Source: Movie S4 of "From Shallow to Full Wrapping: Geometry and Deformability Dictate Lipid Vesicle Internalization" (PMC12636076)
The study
The authors use giant unilamellar vesicles (GUVs), cell-free lipid membrane compartments, in which a small vesicle adheres to a larger one. A nonadsorbing polymer (polyacrylamide) causes the adhesion by depletion. They combine confocal microscopy with simulations to ask how vesicle geometry, deformability and adhesion affect wrapping of the small vesicle by the large one.

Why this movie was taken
It is part of the test with light. The GUV membranes contain azo-PC, a photoresponsive lipid that isomerizes under UV and so changes membrane area. One large and one small vesicle in contact are filmed by confocal fluorescence, in a single greyscale panel. The signal is membrane fluorescence; where the two membranes overlap in the adhered region, it is brighter. A clock is printed at top left, from 0.0 to 29.5 s; the label "UV on" is present in the last frame and absent from the first. Scale bar 20 µm. There are no cells.

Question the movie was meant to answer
Does UV illumination change the shapes of the two vesicles and the way they are in contact, and if so how and when?

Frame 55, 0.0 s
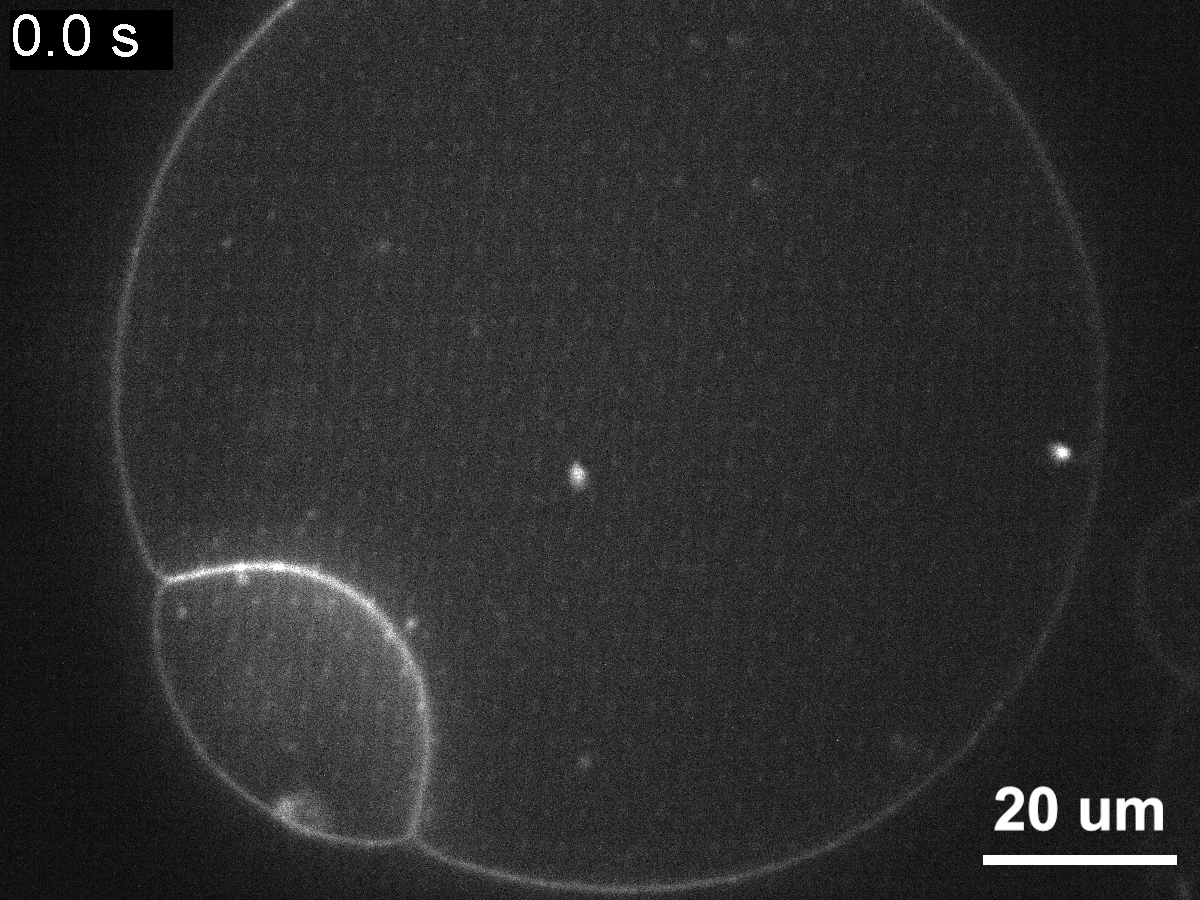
Two lipid compartments, with no cells or proteins to drive them, are held together by depletion. Polyacrylamide is excluded from the narrow gap between the membranes, so its osmotic pressure pushes them together, and each added patch of contact lowers the free energy. Spreading of that contact is opposed by bending and tension, and limited by how much membrane each vesicle has to spare for its enclosed volume. Azo-PC lets the experiment change this last term: UV switches its tail from trans to the bent cis form, which in other work enlarges the area per lipid and usually softens the bilayer.

Before UV, the pair is already strongly adhered and the small vesicle is partially wrapped. The large vesicle, about 100 µm across, is indented by its neighbour. The doubled membrane of the contact zone shines brighter and bulges into the large vesicle, while the small vesicle's single-membrane outer side stays exposed, giving it a lens shape about 37 µm between its corners. The sharp corners where the three membrane segments meet suggest that adhesion and tension outweigh bending at this scale. The smooth free arcs show no obvious slack, so wrapping is probably area-limited, and light-generated area could let it proceed.

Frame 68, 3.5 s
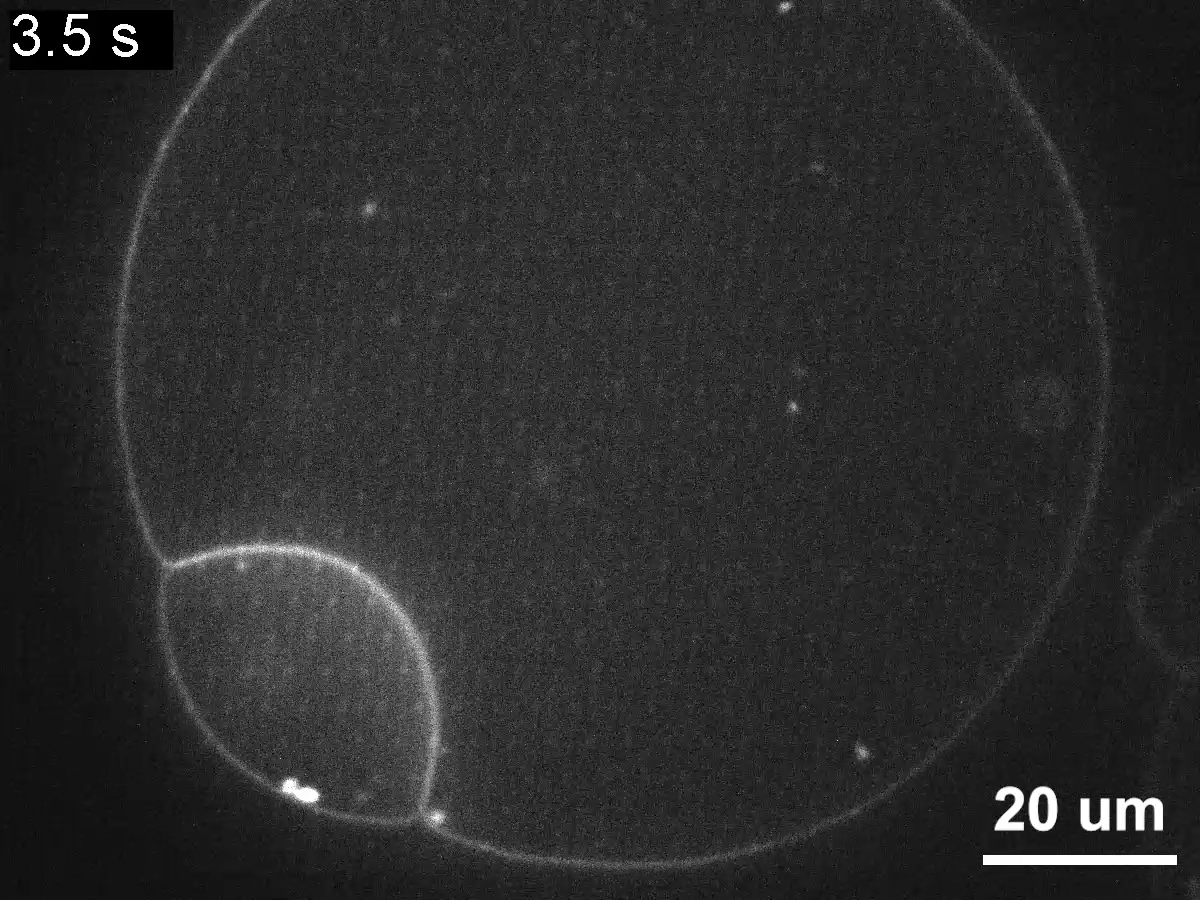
The adhered pair is at or close to mechanical balance, with depletion attraction matched by membrane tension and bending. Over these 3.5 s the contact neither spreads nor peels. The corners stay about 37 µm apart and sharp, the contact cap keeps its bulge into the large vesicle, and the small vesicle's exposed side keeps its curvature. The pair drifts together by roughly 2 µm, which should not be read as engulfment.

No "UV on" label has appeared, so this is a dark baseline in which azo-PC is presumably still mostly trans. The steadiness supports the idea that the small vesicle's partial wrapping is a settled state, not a slow approach to full wrapping, though this is a short window. Small particles, probably lipid debris, move about inside the large vesicle, while a clump stays beside the small vesicle's free membrane without visibly deforming it. The free membranes still show no large undulations, consistent with little spare area.

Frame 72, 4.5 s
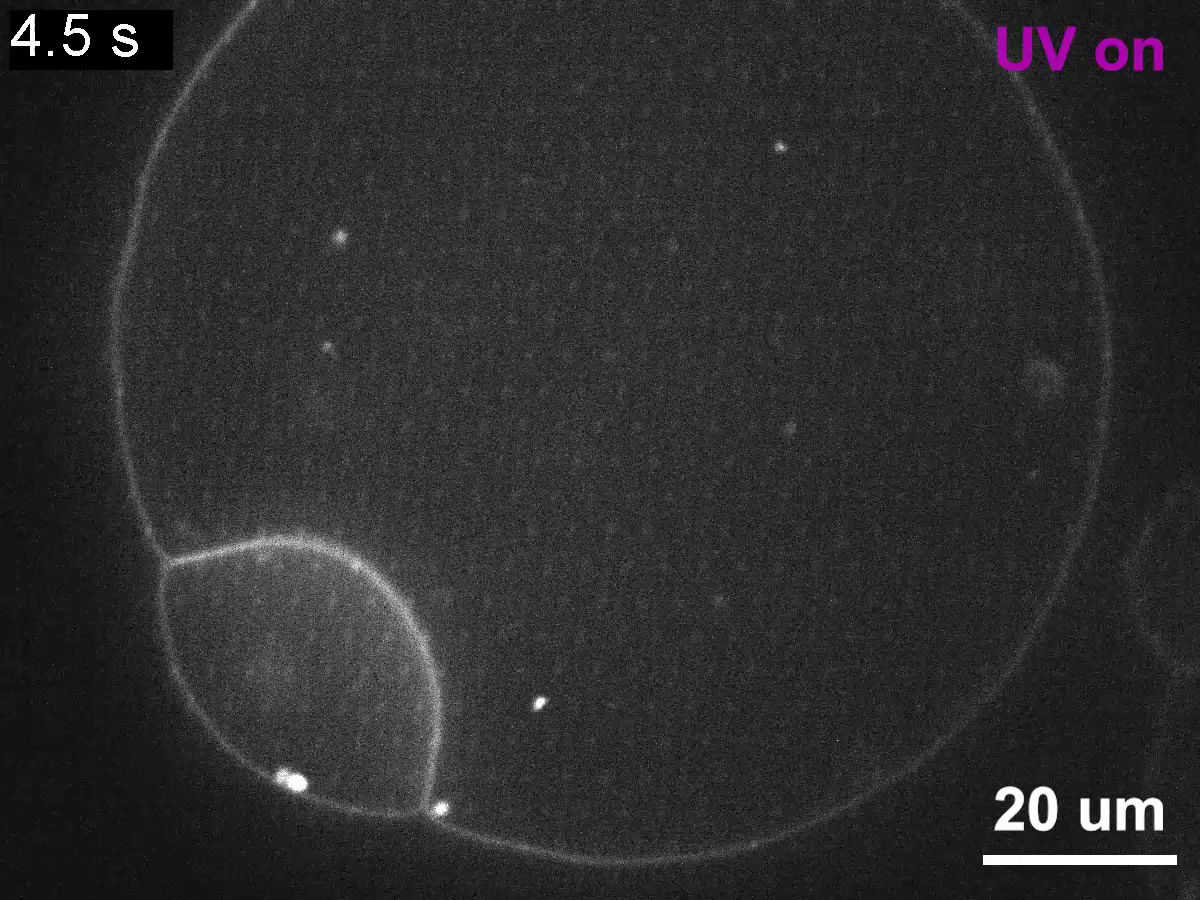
UV has just been switched on, and the first sign of a response is a relaxing membrane, not further wrapping. Up to 4.0 s the contact cap keeps its even curve. At 4.5 s, in the first labelled frame, its stretch beside the upper corner is straighter, the crest has shifted about 2 µm along the cap, and the band looks slightly softer. The large vesicle's free membrane near that side also looks faintly uneven, where it had been a smooth arc.

Azo-PC is probably switching to cis within this half second, adding area at nearly fixed volume. That would lower tension and let thermal undulations and small pressure imbalances bend even the adhered double membrane. The corners remain sharp and about 37 µm apart, so the adhesion edge has not measurably advanced or retreated. One frame cannot separate a lasting shape change from a passing fluctuation, and the new area has not yet visibly been spent on wrapping.

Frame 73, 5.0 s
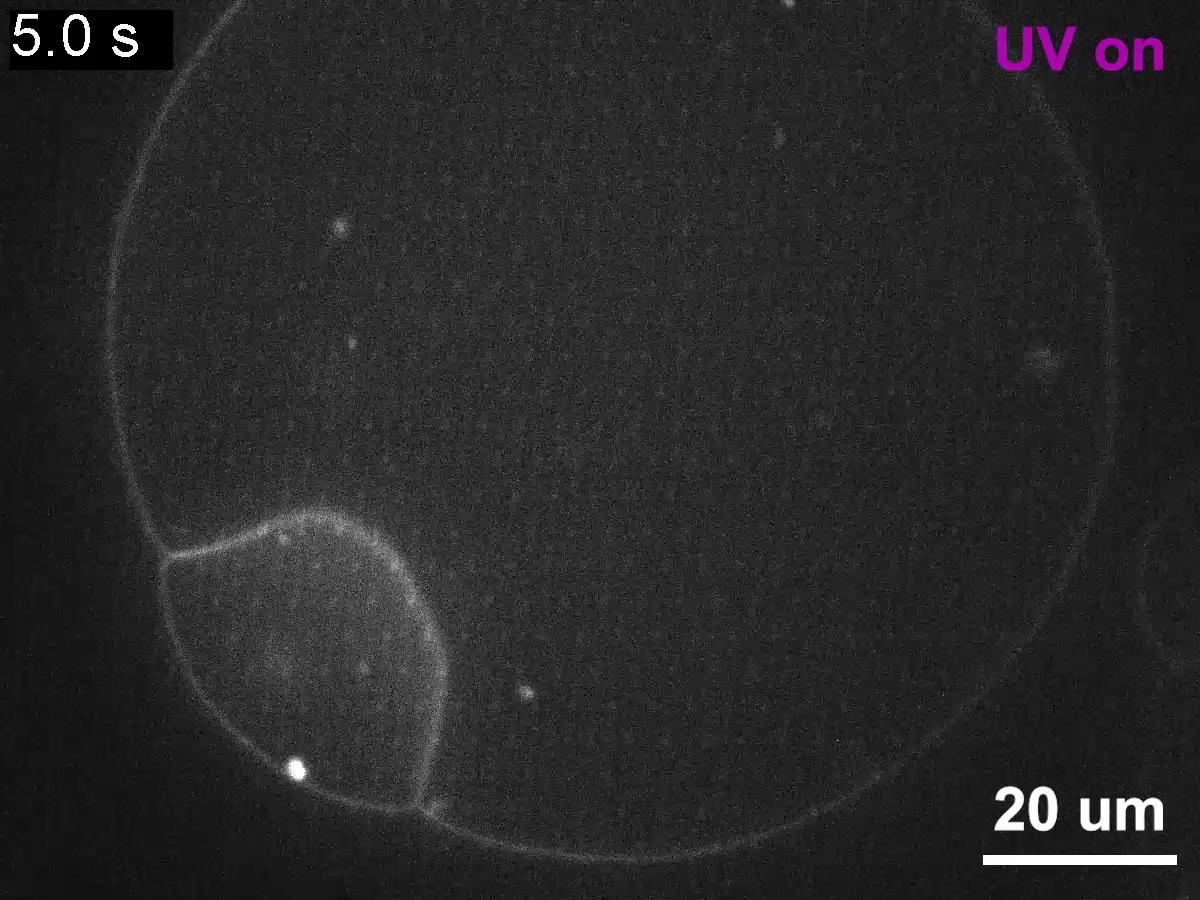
The adhered pair is now putting membrane into the contact zone, which bulges deeper into the large vesicle while the small vesicle's exposed side flattens. The cap moves 2-3 µm further from the line joining its corners, and the exposed side draws in by about 1.5 µm, yet the sharp corners stay about 37 µm apart and the enclosed section keeps its size. The small vesicle is therefore shifting volume inward through an adhesion edge that has not yet moved. This continues the change seen at 4.5 s and argues against a passing fluctuation there.

Beside the upper corner the cap has gone from straight to reverse-curved, and the lower flank has lost most of its outward bow. Such a profile does not fit a cap held at uniform tension and pressure difference. It probably means that cis azo-PC has lowered tension enough for bending and adhesion to shape the contact. The broader tip band could reflect fluctuation or tilt of the membrane out of focus.

Free and adhered membranes also dim together, by nearly 40%, so the fainter contact band is a response of the label or imaging to UV and not separation of the two membranes. The faint unevenness of the large vesicle's free membrane has gone and was probably transient.

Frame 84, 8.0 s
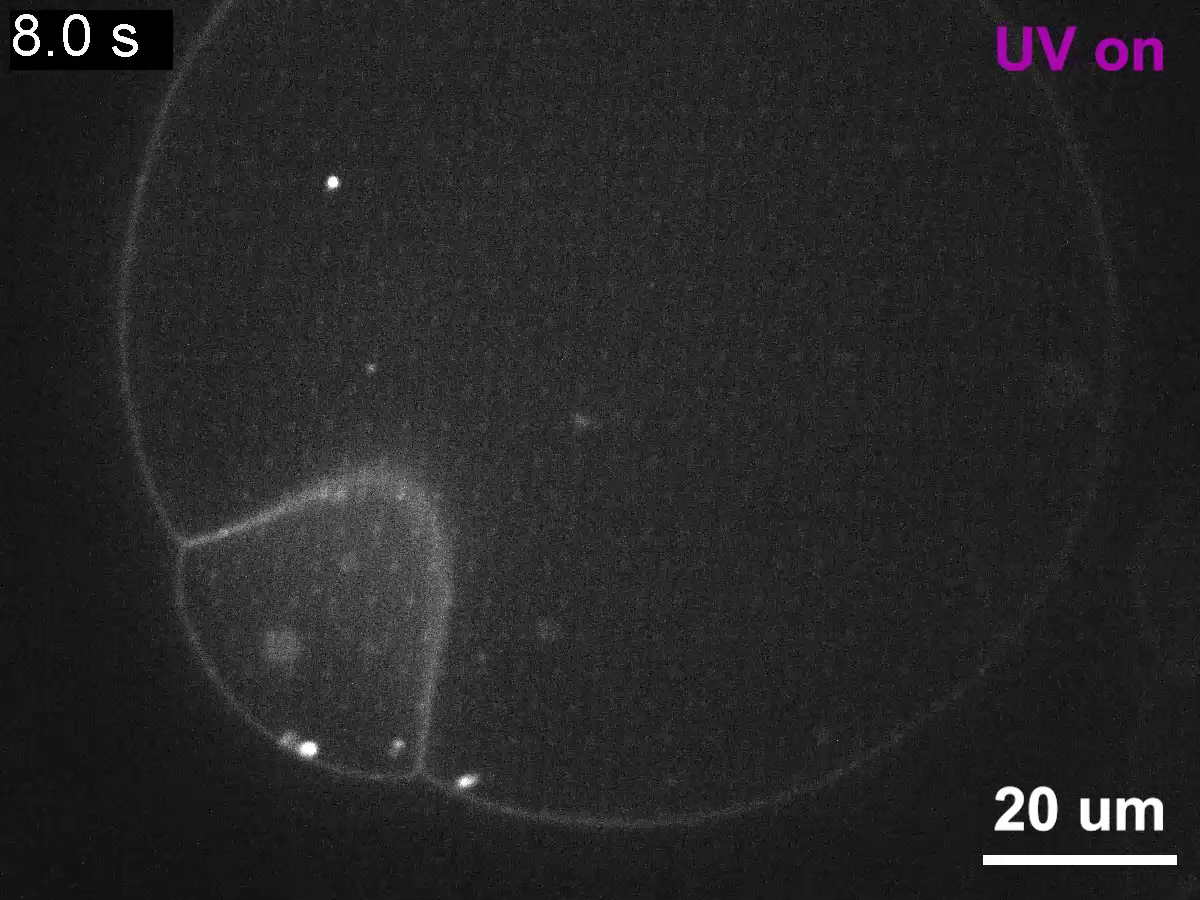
The small vesicle is now being wrapped further, in two coupled ways: the contact zone reaches deeper into the large vesicle and the opening has begun to close. Over 3 s the cap gains about 4 µm of depth. The sharp corners draw together from about 37 to 34 µm apart, nearly all of it by 7.0 s, and then hold. The exposed side, now shorter, regains the curvature it had lost at 5.0 s, so its flattening was a passing stage. The doubled membrane lengthens by a few micrometres in section, as expected if the adhesion edge advances onto formerly free membrane.

The depletion attraction was probably strong enough for this all along but limited by area. As azo-PC adds area, a nearly fixed volume can be enclosed in a longer, less round shape, and adhesion gains from it. The flanks become straighter while bending concentrates at a blunt tip, so the cap has moved further from a tense spherical one.

The tip band is now about twice as broad as before UV while the flanks stay narrow, which suggests fluctuation or out-of-focus tilt. The plane probably misses the small vesicle's axis here, so depth may be underestimated. Focus drift could also contribute to the narrowing, as the large vesicle's section is about 1.5 µm narrower than at 5.0 s.

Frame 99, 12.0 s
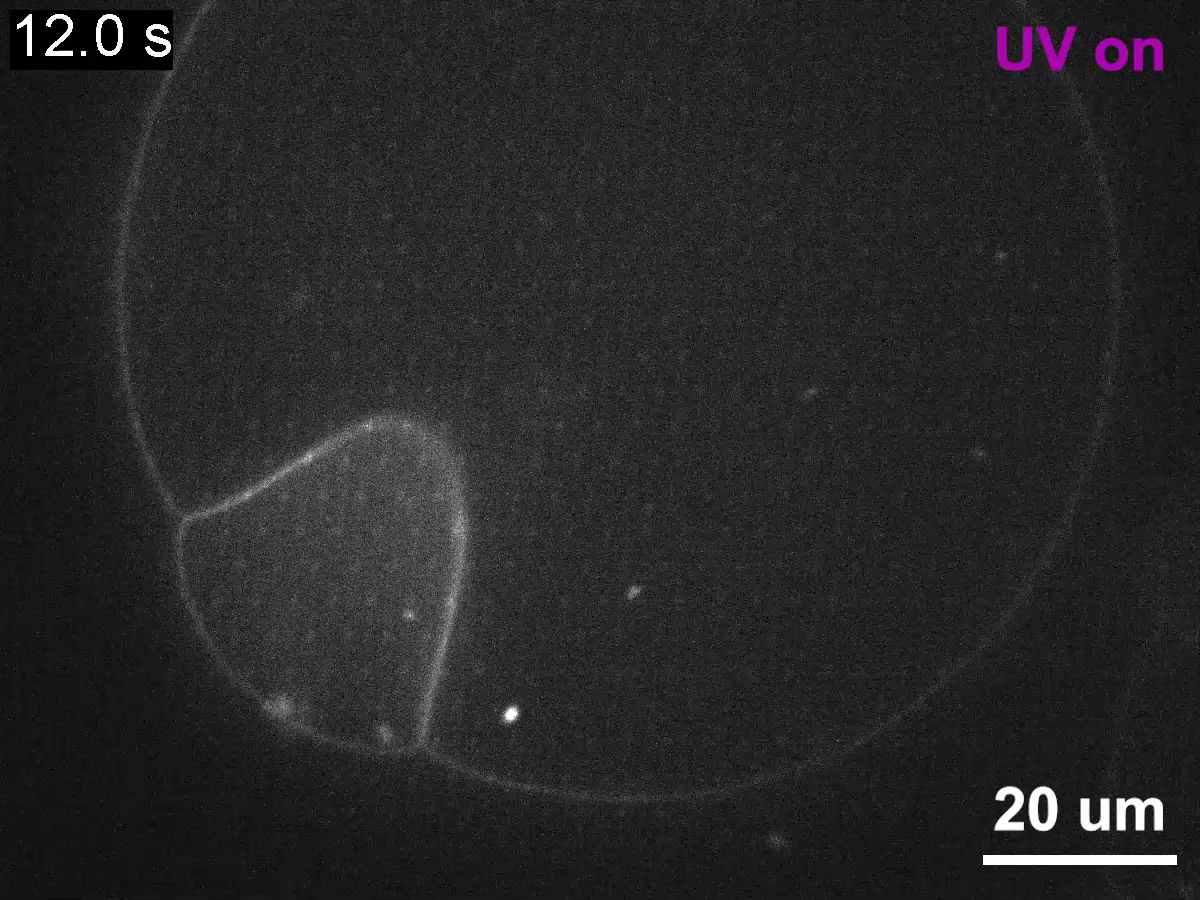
The contact zone keeps pushing into the large vesicle, but wrapping has slowed and the opening has stopped closing. The cap gains 3-3.5 µm of depth in 4 s, against about 4 µm in the previous 3 s, while the corners stay about 34 µm apart and the exposed side keeps its curvature. In this section, the extra doubled membrane therefore comes from a longer cap, not from the adhesion edge advancing over the free side.

Both flanks now lead from the corners into a rounded tip, the upper one clearly inward-curved and the lower one nearly straight, a pear-like form that suggests low tension, with bending and adhesion setting the profile. The slowing need not mean that isomerization is ending. In other azo-PC vesicles the membrane responds to UV in about half a second, a pace set by flow and membrane viscosity and not by the switch itself (PMC10625111), so a stage lasting many seconds here is probably limited by moving fluid and membrane in so large a pair, or by the approach to balance.

The tip band is crisper, so its earlier blur was probably partly membrane tilt or fluctuation. The section enlarges by about 15% although the volume should hardly change, so the small vesicle is probably turning back into the plane or narrowing outside it, and some of the depth gain may come from that.

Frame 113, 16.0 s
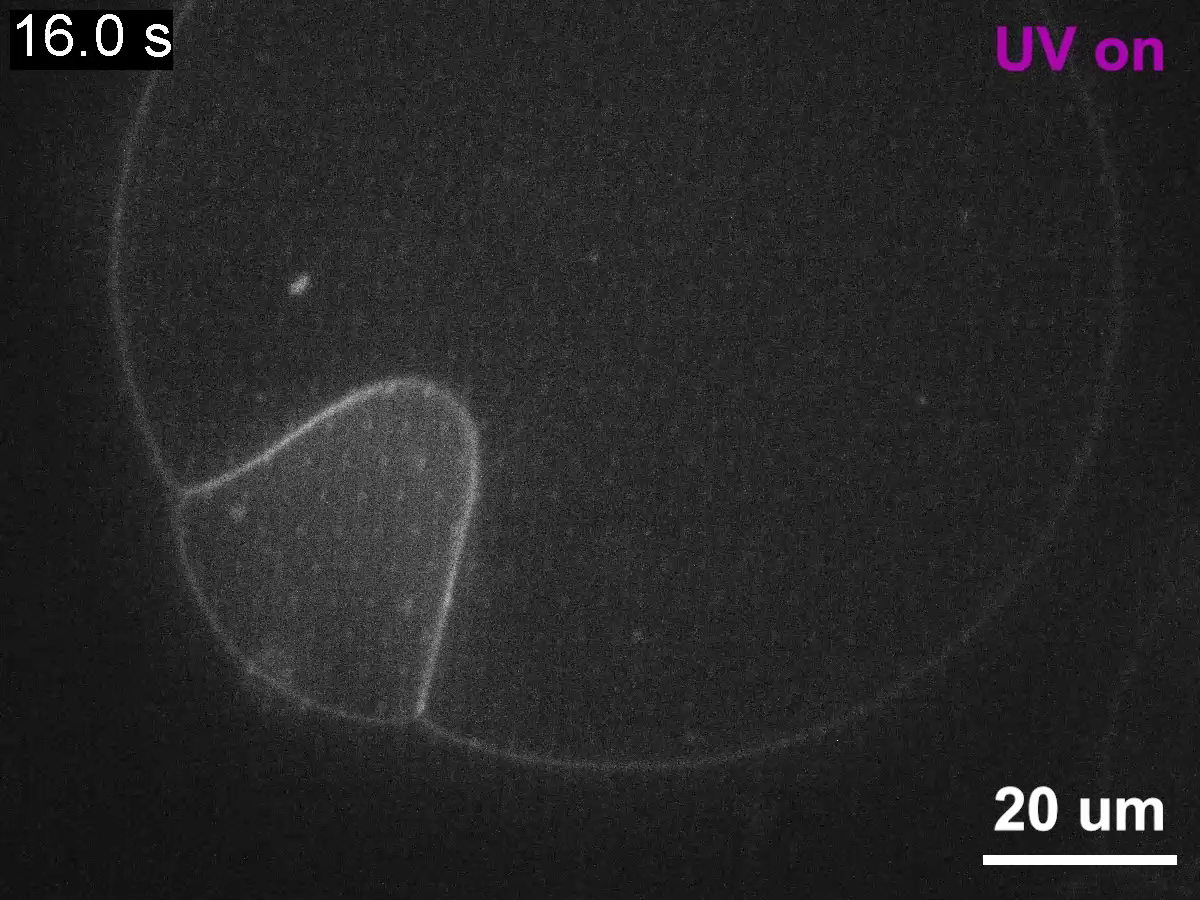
The wrapped pair is approaching a new balance: the contact zone deepens into the large vesicle by only about 2 µm in 4 s, against 3-3.5 µm in the previous 4 s, and nearly all of that comes before 15.5 s, after which the depth holds. The corners stay sharp and about 34 µm apart, and the small vesicle's exposed side keeps its curvature, so the adhesion edge is not visibly advancing. Most of the apparent upward travel of the tip is a shared drift of both vesicles by about 3 µm.

The extra doubled membrane goes into shape: the tip is narrower and more sharply rounded, making the small vesicle more elongated. The levelling-off fits a pair that has used the area it can spend at its fixed volumes, but it does not say when azo-PC reached its cis-rich steady state, which could have been much earlier, with viscous drag setting the pace. The open side suggests that wrapping is again limited, probably by area and volume. The large vesicle's section is slightly wider, by less than 1 µm, so a focus shift may contribute to this small gain.

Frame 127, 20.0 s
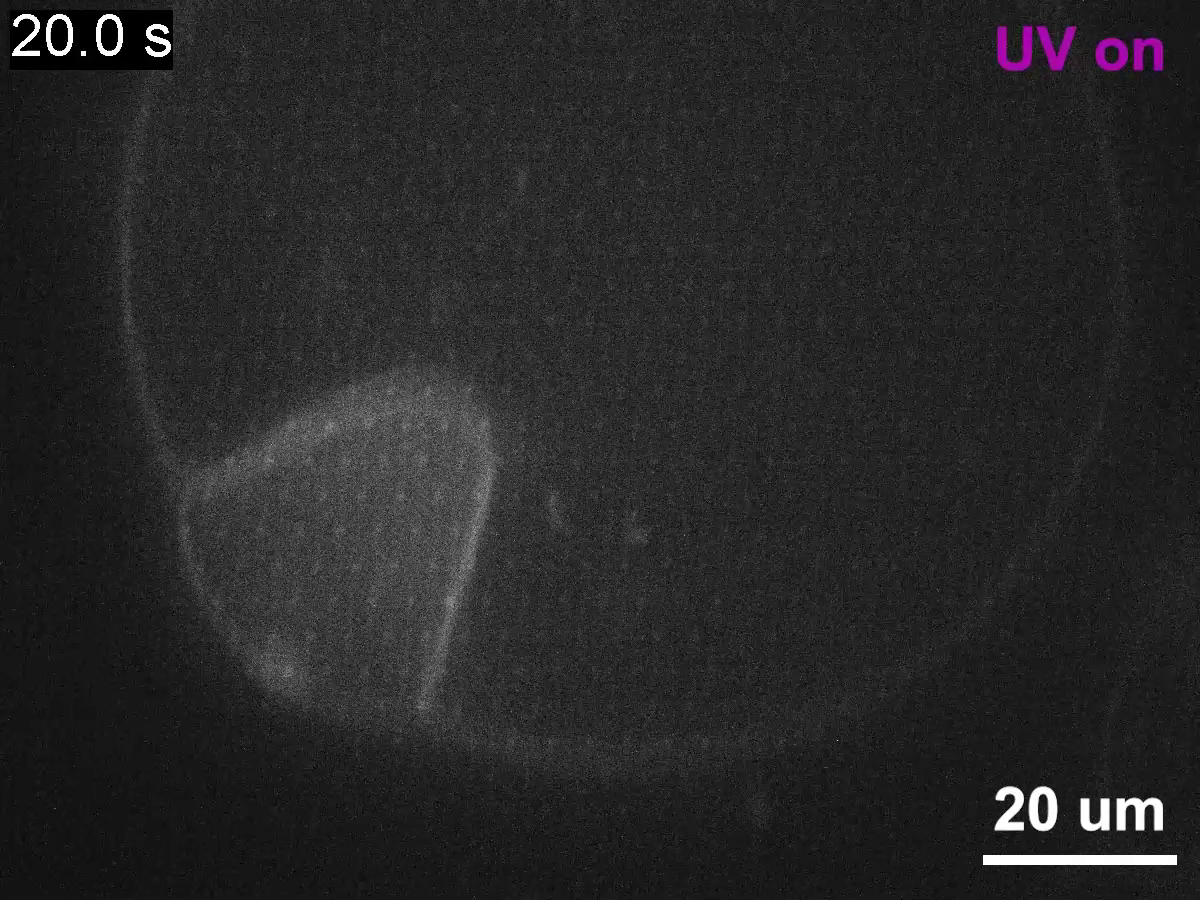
The wrapped pair is now at or very near its new balance, and what remains is a slight sideways adjustment of the contact zone, not further engulfment. Through 19.5 s the corners stay sharp and about 34 µm apart, the exposed side keeps its curvature, and the cap gains no measurable depth. The tip leans by about 1 µm toward the side of the lower corner, and from about 17 s that flank gains a clearer inward curve near its base. A nearly fixed area and volume with low tension would probably allow such a shape change at little energy cost. The stalled depth is what a pair would show once its usable area is spent under steady UV.

The broad tip band at 20.0 s is probably motion blur from a shared displacement: free particles streak in one direction, membranes lying across it smear, and the flank running along it stays sharp. It therefore gives no evidence of unbinding or stronger fluctuations.

